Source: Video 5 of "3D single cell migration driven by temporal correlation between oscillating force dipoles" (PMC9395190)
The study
The authors place single fibroblasts in a cell-derived matrix (CDM), a meshwork of extracellular matrix proteins made by a confluent layer of NIH3T3 fibroblasts over about 8 days and then cleared of those cells by lysis. They film the cells and the matrix around them and study how cell movement and cell-matrix interactions are related.

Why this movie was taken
It is part of the basic description of cells in the CDM, with no drug or laser treatment mentioned. The cell is presumably an NIH3T3 mouse fibroblast, the main line used; the caption does not name it. Single grey panel that looks like phase contrast; no fluorescent marker is visible. The printed clock is in hh:mm and runs from 00:00 to 09:05; the frame count suggests about 5 min between distinct frames (inferred). Scale bar 25 µm. The file name and clock format fit Video 5, but another movie of an untreated cell in CDM has a similar caption, so a mix-up cannot be fully excluded.

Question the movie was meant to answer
How do the cell's shape and position change over several hours in the CDM, and what, if anything, happens to the surrounding matrix?

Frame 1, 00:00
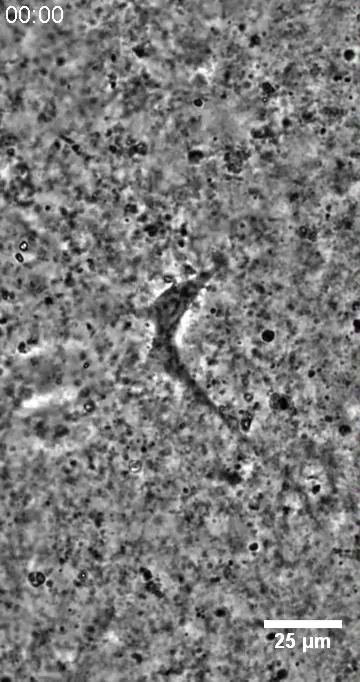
A single fibroblast, presumably NIH3T3, sits in a matrix that other fibroblasts secreted and then left behind when they were lysed. Such matrices are typically rich in fibronectin and collagen. From work on other fibroblasts, the cell is expected to grip fibres through integrin adhesions, extend its front by actin polymerisation, and pull with actomyosin. Microtubules and intermediate filaments help it keep a long shape, and the rear must let go before the body can advance. The same traction that moves the cell can strain the meshwork, so the granules and remnants embedded around it can serve as natural markers of matrix displacement. The movie asks how shape, position and matrix change together over nine hours.

At the start the fibroblast is already spread and elongated, about 70 µm from tip to tip. A thicker body, probably holding the nucleus, carries a short process on one side and a long, tapering one on the other, and the cell bends sharply between them. That bend suggests it is anchored at both ends and follows or pulls on fibres running in different directions, though phase contrast does not resolve the fibres. Neither end spreads into a broad lamellipodium, and one frame cannot say which is the front or whether the matrix is under tension.

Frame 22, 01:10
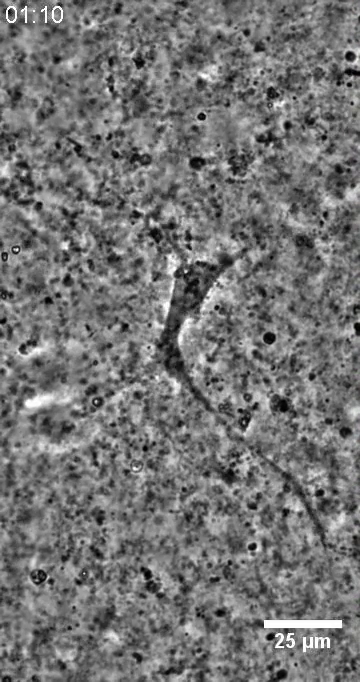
The fibroblast polarises toward its short process, and its pull seems to reach into the matrix ahead. By about 00:25 this end has sent a thin extension forward. From about 00:45 it broadens on its other side, and by 01:10 it is a blunt, forked front, probably built by actin polymerisation and stabilised by new integrin adhesions on diverging fibres. The thick body follows by roughly 10 µm, while the sharp bend behind it hardly moves. The long process narrows into a thin tail, much longer than seen at 00:00; because it appears within 15 minutes, some of it may simply have been out of focus, so the 70 µm length was probably an underestimate.

Several granules ahead of the front, some tens of µm away, drift gradually 2–5 µm toward the cell, and one beside it moves about 3 µm inward, while those around the tail stay nearly still. Actomyosin traction through the front is the likely cause, though matrix relaxation cannot be excluded. A granule touching the front advances with it, perhaps stuck to the cell.

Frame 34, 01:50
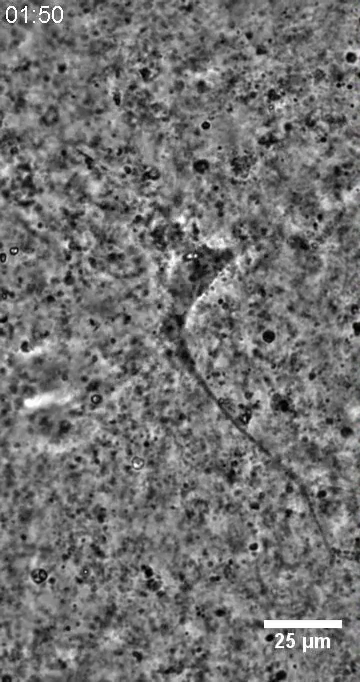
The fibroblast now brings its rear forward while the front gains little ground, and it draws matrix in from both ends. The blunt front advances only about 2 µm, but the dark material in the body, probably around the nucleus, moves about 5 µm toward it. The bend, nearly fixed until now, shifts roughly 7 µm the same way. Adhesions there have probably weakened or slid, letting actomyosin contraction shorten the body. The tail's far end stays put as its near part straightens and thins, as expected if it is anchored and stretched. By 01:40 a faint thin strand also runs from beside the distal tail to the field edge; it could be a side branch of the cell or a fibre coming into focus. From 01:45 the body's outer flank loses contrast; it may be flattening or leaving focus.

The matrix ahead of the front and off to its outer side comes about 3-5 µm closer, with the largest step at 01:40-01:45. The matrix behind the bend moves the opposite way, forward with the cell, by about 2-3 µm, fading to about 1 µm or less along the far tail. Matrix converging on the body from front and rear fits a cell contracting between two anchors, more than a front that pulls alone. The granule at the front still travels with the body, supporting attachment to the cell.

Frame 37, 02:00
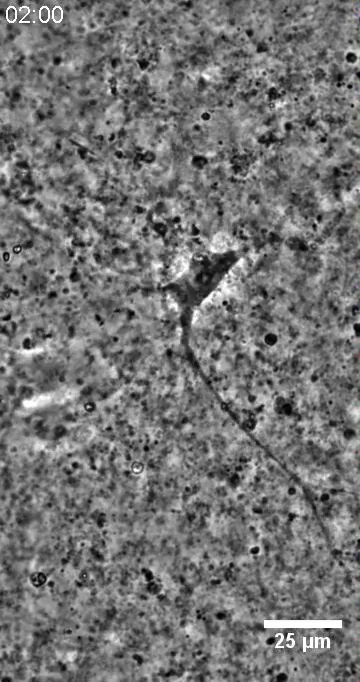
The fibroblast abruptly loses part of its grip, and the matrix it had been drawing inward springs back on both sides. Between 01:55 and 02:00 granules ahead of the cell jump about 2-3.5 µm away from it, undoing much of their slow approach. The matrix behind the bend and beside the tail drifts 1-2 µm the other way, toward the tail tip, starting already by 01:55. Regions farther to the side barely move or shift slightly inward. Because matrix in front and behind moves in opposite directions, drift of the whole field cannot explain this. The recoil suggests that stored elastic strain was released when adhesions, or the fibres they held, gave way. It strengthens the case for cell traction over passive matrix relaxation as the cause of the earlier drift.

The cell draws in its broad outer flank and becomes a compact, sharply outlined triangle, probably thicker as actomyosin contracts against fewer anchors. The inner front tip still holds, reaching about 3 µm farther, and a thin arm remains or forms on the outer side. The body-tail junction straightens, while the distal tail stays anchored.

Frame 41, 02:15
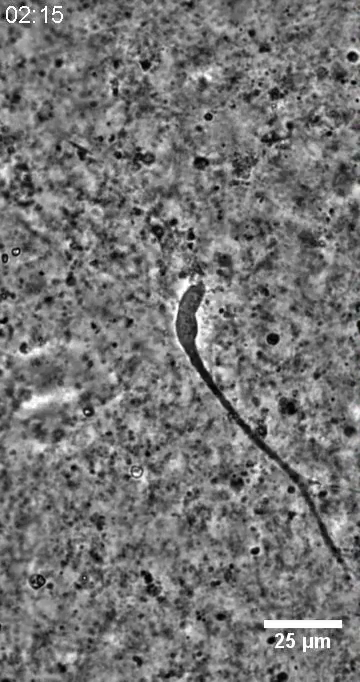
The fibroblast gives one last hard pull, then loses its front grip altogether and recoils toward its anchored tail. The outer arm is gone by 02:05, leaving one forward tip. Between 02:05 and 02:10 the triangular body shrinks and the matrix converges on it from every side by up to about 2 µm, as expected from a brief burst of actomyosin contraction. In the next five minutes the last front tip retracts about 18 µm, the body swings into line with the tail, and it becomes a smooth, compact rod. The matrix around it now moves outward on all sides by about 1-2.5 µm, most strongly behind the body and beside the tail. Contraction followed at once by recoil fits failure of overloaded front adhesions, or of the fibres they held, better than slow disassembly alone; adhesions themselves are not seen.

The middle of the tail begins to thicken by 02:10, and by 02:15 it is thick along most of its length without its end pulling in. It has probably shortened from a stretched state and taken up cytoplasm driven rearward, although a focus change may add to its contrast. The cell has lost its earlier polarity, but no new leading edge is clear yet.

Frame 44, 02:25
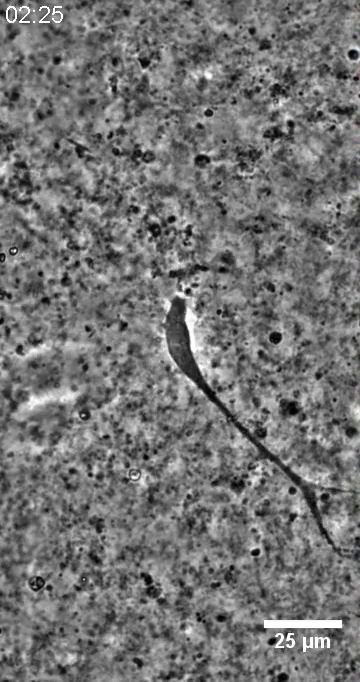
The fibroblast's former tail becomes its more active end, but a true reversal is not yet clear. The thin strand seen beside the distal tail since 01:40, which already ran to the field edge, now joins the tail: by 02:20 the tail is continuous with it, and by 02:25 its base has widened into a small wedge. This suggests that the cell is filling and spreading onto an existing thin branch, or onto a fibre lying there, more than growing a new process, probably with actin pushing the wedge outward. The other distal arm loses a few µm of its thick portion, so this end is being remodelled.

The former front tip shifts about 7 µm back and sideways, and the body lengthens and broadens toward the tail. The tail between body and fork straightens, as expected if the distal adhesions now bear more tension. The matrix beyond the old front and behind the body moves a further 1-3 µm away, mostly by 02:20, so the relaxation that began with front release continues. No clear inward pull around the branch is visible yet.

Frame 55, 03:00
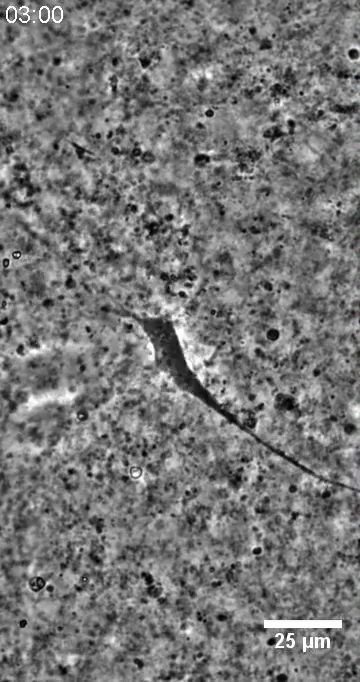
The fibroblast has not settled on a direction, and both ends probe. The old front sends out a pointed process on its outer side by 02:30, withdraws it by 02:45 as the body's outer flank bulges, and extends another thin one by 02:55. Such short-lived protrusions suggest actin-driven extensions whose adhesions fail to mature. Two granules beyond that side still come about 2 µm closer, perhaps reflecting weak traction.

The tail resolves its fork abruptly. Its older distal arm is still extended at 02:45 but gone by 02:50, leaving the side branch as the only visible continuation. The tail swings into line with it, and granules beside the tail move about 2–5 µm toward the body, one next to it most. Probably the old arm detached and contraction or elastic recoil carried tail and nearby matrix together. The body's blunt end also shifts rearward by several µm, so the remaining branch probably still holds.

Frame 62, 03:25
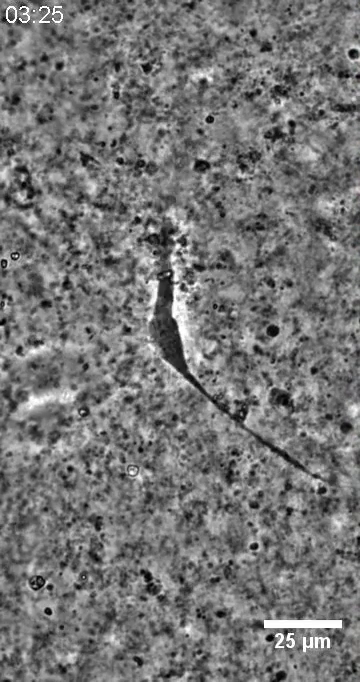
The fibroblast commits to its original direction: a new front takes hold and the rear then lets go. The thin side process is gone by 03:05 as the body's outer flank bulges again. A narrow process enters the granule cluster ahead by 03:10; by 03:15 the blunt end has extended at least 13 µm, and by 03:25 a fainter part seems to continue beyond it. The process probably follows fibres and matures adhesions there. Granules well ahead, on the outer side, come about 3-4 µm closer, mostly after 03:05, supporting renewed traction.

The tail's remaining branch still reaches the field edge at 03:15, but by 03:20 its end has retracted at least 11 µm and rounded up. In the same five minutes the matrix closes on the cell from both ends: about 1 µm ahead, and about 2.5 µm beside the tail, where it totals about 3 µm forward over the interval. Because release follows the front's extension and coincides with this inward pull, rear contractility probably overcame the distal adhesions. The matrix beside the tail moves with it and does not spring back, so the tail probably stays coupled to fibres along its length. The tail-body junction also advances about 8 µm.

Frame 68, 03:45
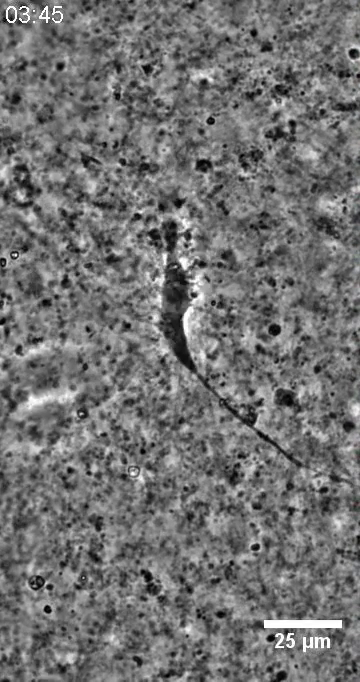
The fibroblast now moves its bulk into the front it secured by 03:25. The widest part of the body shifts forward by roughly 10 µm. The once narrow neck broadens on both flanks from 03:35, with a bulge by 03:40 on its inner flank, the concave side of the curve that body and tail make, while the rear of the body narrows. Actomyosin contraction behind is probably driving cytoplasm, and perhaps the nucleus, forward. The leading process gains only a few µm, so this is translocation more than new protrusion. The body's softer contrast suggests flattening or a focus change.

The tail's thick part shortens about 8 µm more, but already by 03:30 a thin strand links it to the field edge and remains at 03:45. The release at 03:20 was therefore probably incomplete: the tail may have thinned to a residual tether, although regrowth along the same path is possible. Granules beside the tail slip back about 1–2 µm, mostly by 03:40, consistent with relaxation or renewed rearward tension. Ahead, granules move about 1 µm closer at most, so fresh traction there is uncertain.

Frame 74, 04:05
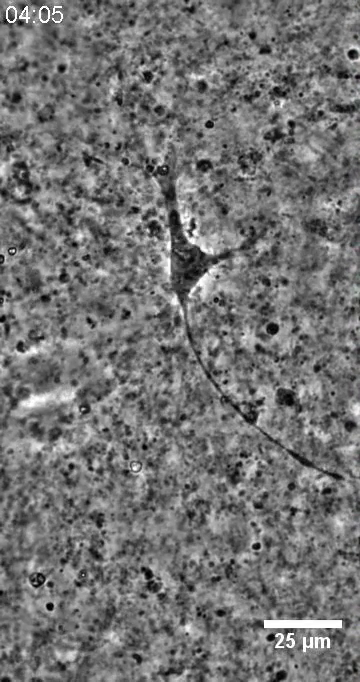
The fibroblast advances in its original direction by extending its front and emptying its rear, while its tail stays long. The tail-body junction moves forward about 20 µm, so cytoplasm, and probably the nucleus, is squeezed forward by actomyosin contraction, leaving a drawn-out, curved thin process behind. The leading process gains roughly 15–20 µm. It shows beyond the granule cluster as a faint strip by 04:00 and is darker and forked at 04:05, so part may also have come into focus.

The inner flank, where the bulge stood at 03:40, sends out a side process at 03:50 that fades at 04:00 and is again clear, about 15 µm long, at 04:05. The body has become a triangle, as expected if tension is now shared among three anchors.

The tail remains visible to near the field edge, with a swelling toward its end, supporting a persistent tether over complete release. The matrix moves toward the cell from three sides: about 1–2 µm ahead, up to 2 µm beyond the side process, and about 2.5–3.5 µm behind and beside the body. The rear pull is the strongest, so the cell drags or draws matrix forward behind it while the front still holds.

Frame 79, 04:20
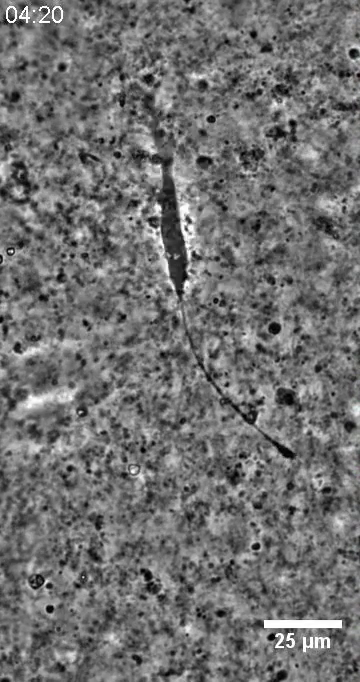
The fibroblast resolves its three-way tension by withdrawing its side process and drawing in part of its tail, while keeping its original front. Between 04:05 and 04:10 the tail's end retracts about 13 µm, then only a few µm more by 04:20. Its swelling becomes a terminal bulb, as expected when retracted cytoplasm collects at the tip; because the retraction then nearly stops, the bulb is probably held by a closer set of adhesions. The rest of the tail keeps its curve instead of straightening, so lateral adhesions or surrounding fibres probably hold it too.

The side process loses about 11 µm by 04:10, is a small nub at 04:15 and is gone by 04:20. Granules near its tip first come about 2 µm inward, then move outward 3–4 µm by 04:20, as expected if the process pulled while retracting and its release let strained matrix recoil. The matrix behind the body also relaxes rearward by about 1 µm.

The body becomes a smooth spindle as its neck thickens, but the tail-body junction barely advances. Contraction therefore probably shifts contents forward ahead of full rear displacement. The front seems to extend another 15–20 µm, although its faint tip may lie out of focus. Granules beside it move 1–2 µm forward, so no clear new inward traction is visible there.

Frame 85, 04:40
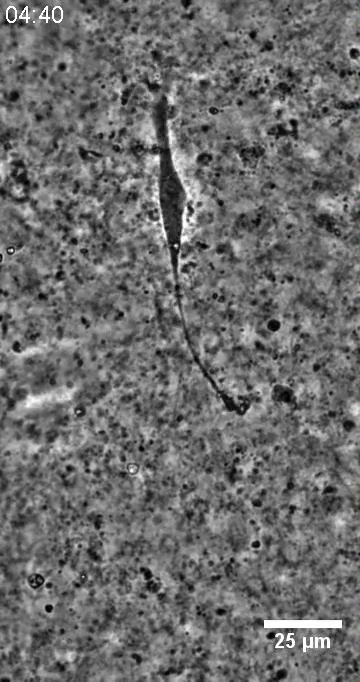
The fibroblast shifts its bulk into the leading process first and releases its rear afterwards. From 04:25 to 04:40 the widest part of the body moves forward by more than 10 µm, while the back of the body narrows into the tail. A bright spot inside the body advances only about 3 µm, so cytoplasm is probably being redistributed, perhaps by actomyosin contraction, faster than the whole cell moves. The leading process thickens but gains little length. It forks into two short arms by 04:35 that are no longer clear at 04:40, through withdrawal or loss of focus.

The tail tip slips only about 3 µm until 04:35, then recoils nearly 20 µm by 04:40, stopping beside a granule that moves about 3 µm forward. Sudden failure of a loaded adhesion is likely.

Granules near the cell shift forward by 1–3 µm while distant ones stay still, consistent with local drag or rear release, without clear inward pull ahead.

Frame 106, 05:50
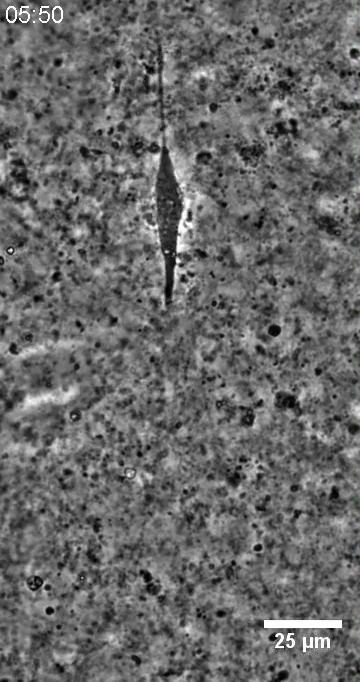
The fibroblast seesaws between its two ends and makes almost no net progress, so its commitment to the original direction, which I inferred at 03:25, has not held. The tail tip leaves its neighbouring granule by 04:55, and between 05:05 and 05:15 the tail retracts about 20–25 µm to a blunt end. Meanwhile the front, which forks at 04:50 and again at 05:10, reaches the field edge at 05:15, and bright spots inside the body advance about 5 µm. This fits rear release under actomyosin tension while the front adhesions hold.

At 05:20 the balance reverses: the front end drops back about 13 µm within five minutes, and the tail regrows more than 20 µm by 05:35, almost to its old granule. The bright spots slip back about 7 µm by 05:40. The tail then shortens by about 30 µm in 15 minutes, so by 05:50 it is a short stub again, the front a thin strand, and the body a compact diamond. The tail has thus completed two shortenings about 35 minutes apart, and neither end seems to hold strong adhesions for long.

The matrix spreads away from the cell in both directions: about 1–3 µm rearward behind it and about 3 µm forward beside the front. It is probably relaxing as traction weakens.

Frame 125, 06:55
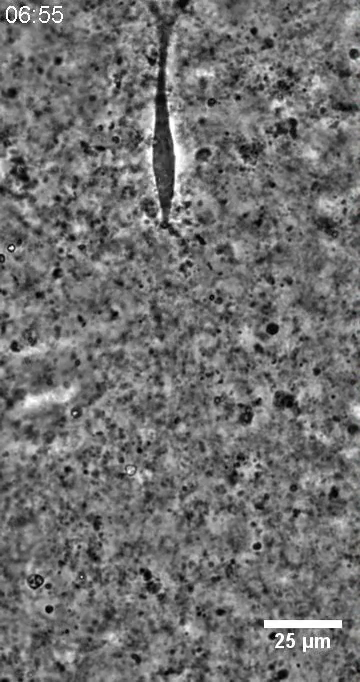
The fibroblast seesaws once more, then breaks toward its original direction, making real progress after the stalemate at 05:50. By 06:10 the tail has regrown about 20–25 µm as a thin process. The front reaches the field edge at 06:15, when both ends are long, but by 06:25 it has dropped back about 15 µm. It returns to the edge by 06:30 with two arms, is indistinct at 06:40, and is clearly forked there again by 06:50. It probably re-extends along the same fibres and only then gains adhesions strong enough to resist the rear; anything beyond the edge is unseen.

The tail gives way as the front returns, retracting more than 25 µm between 06:20 and 06:30. It briefly regains a few µm and shrinks to a short point by 06:55, as expected if actomyosin contraction repeatedly overcomes weak rear adhesions. The body's widest part advances by at least 12 µm from 06:10 to 06:55.

The matrix behind the rear moves about 2–3 µm forward, and that beside the front 1–2 µm, while distant parts shift less. Fibres still attached to the advancing cell probably drag it; matrix recoil after rear release could contribute.

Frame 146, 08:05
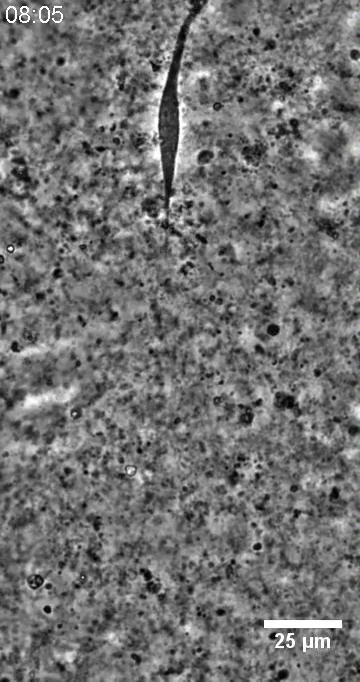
The fibroblast turns its front and pulls harder against its rear, but gains only about 7-10 µm at the body's widest part, mostly by 07:15. The front is still forked at the field edge at 07:20. By 07:25 only the outer course remains, and the leading process has swung about 10 µm sideways at the edge. The inner arm probably lost its adhesions, letting tension line the cell up with the surviving arm. A granule beside the front moves 2-3 µm outward and rearward, starting before the swing, so the matrix there is probably displaced as the balance of forces changes. At the swing itself the matrix behind the cell slips about 1 µm rearward.

The rear gives first one way, then the other. The tail tip and adjoining granules slip about 3-4 µm and 2-3 µm rearward by 07:25. The tail then shortens by about 10 µm between 07:40 and 07:55, while those granules come forward, in all about 4 µm. By 08:00 a thin strand spans the gap again and they snap back about 3 µm, then creep forward about 1 µm by 08:05. This suggests an elastic link that actomyosin strains without fully breaking, although regrowth is possible.

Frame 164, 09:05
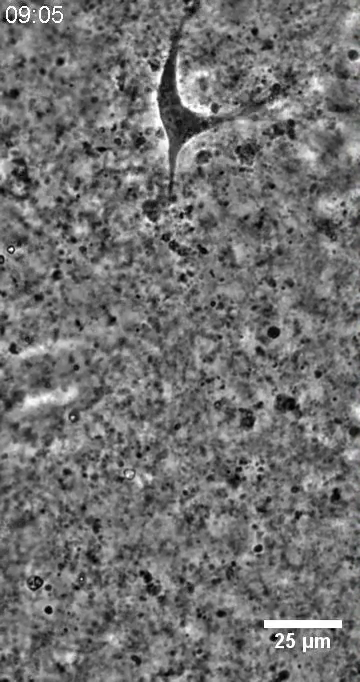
The fibroblast loses its hold ahead and sends a strong new process sideways, so the forward break I described at 06:55 did not lead to steady migration. It takes several attempts. A small protrusion low on its flank at 08:15 is gone by 08:20; others higher up the flank, thin at 08:25 and pointed at 08:35, are withdrawn by 08:45. Meanwhile the leading process thins at 08:25, then puts out a broad second arm from 08:40 and is thick and forked at 08:45.

By 08:55 the front has recoiled about 10 µm, the body has broadened and the flank protrudes again. Within ten minutes this becomes a tapering arm about 25-30 µm long, probably built by actin and stabilised along fibres, while the front again reaches toward the edge as a thin strand.

Granules behind the tail slip about 2-3.5 µm rearward by 08:20 and come forward by 08:45. They fall back about 1-3 µm at 08:50, just before the front visibly retracts, so tension through the cell probably dropped before the front tip let go. This supports an elastic link through cell and matrix. One granule touched by the new process moves about 4 µm inward and rearward, then partly returns. The movie ends with three competing ends and no settled direction.

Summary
A single fibroblast moves through the fibroblast-made matrix by extending thin processes, loading their adhesions and probably contracting its actomyosin until one anchor gives way. From 00:00 to 01:50 it pulls forward; matrix ahead drifts inward, and late in this phase matrix behind the bend is drawn forward too. At 01:50-02:15 its front grip fails in steps, the matrix springs back and the cell recoils into a rod. Both ends then probe (02:15-03:00) until a front holds at about 03:15. The cell shifts its bulk into that process and lengthens, while the rear slips in sudden steps, notably at 04:05-04:10 and 04:35-04:40. It stalls from 04:55 to 05:50, as front and tail lengthen and shorten; the tail shortens by 20-30 µm three times, at 05:05-05:15, 05:35-05:50 and 06:20-06:30. It advances again after 06:10 and gains little after 07:15. By 09:05 it is a three-armed cell with a new side process. Its body has moved roughly 60 µm, about 7 µm per hour, mostly in two phases separated by stalls. The molecular steps are inferred from other work.

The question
The movie answers the shape and position part clearly. The cell changes from bent and bipolar (00:00) to a rod with a long tail (02:15), a long spindle (04:40), a compact diamond (05:50) and a three-armed form (09:05), while advancing intermittently along one overall direction. The matrix part is answered partly. Matrix moves several µm toward the cell during pulling, from ahead and from behind (01:10-01:50, 03:00-03:25), spreads away in both directions when grip fails (01:50-02:00, 02:10-02:15), and moves with the tail as it retracts or slips (04:35-04:40, 07:40-08:05). These opposite motions on two sides of the cell exclude whole-field drift. In another cell of the same study under blebbistatin, which inhibits myosin II, the surrounding matrix is almost still after the first half hour, about 0.04 µm per 6 min against about 0.2 µm per 5 min here. That supports myosin-driven traction, although that cell also rounds up. Fibres, adhesions, forces and depth are unseen here, and this is one cell.

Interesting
1. The front fails in two stages, and the second is preceded by a contraction. Matrix recoil begins at 01:50-02:00; at 02:05-02:10 the matrix converges on the cell from all sides by up to 2 µm, and at 02:10-02:15 it moves outward on all sides as the last front tip retracts about 18 µm. A similar convergence from both ends accompanies rear release at 03:15-03:20. A pulse of myosin contraction may trigger release of the weaker end. I am fairly sure of the order, not the cause. Imaging myosin, paxillin and labelled fibronectin every few seconds would separate adhesion failure from fibre breakage.

2. The tail repeatedly shrinks to a stub and lengthens again (05:15-06:10), and a thin strand reappears after apparent release (03:30, 08:00). The cell may keep residual tethers as paths back, or regrow along the same fibres. Confidence is moderate because thin strands can leave focus. Membrane and actin labels in 3D could decide, as could cutting the strand by laser.

3. By the end, the matrix on both flanks of the cell's starting place lies about 3-5 µm farther out than at 00:00, in a roughly radial pattern that fades to 1-2 µm far behind. The matrix was probably already drawn in at the start and relaxed once the cell moved away, though permanent rearrangement is possible. Confidence is moderate, because small tracking errors add up over nine hours. Tracking beads before and after removing contractility or the cell, with cell-free controls, would test this.

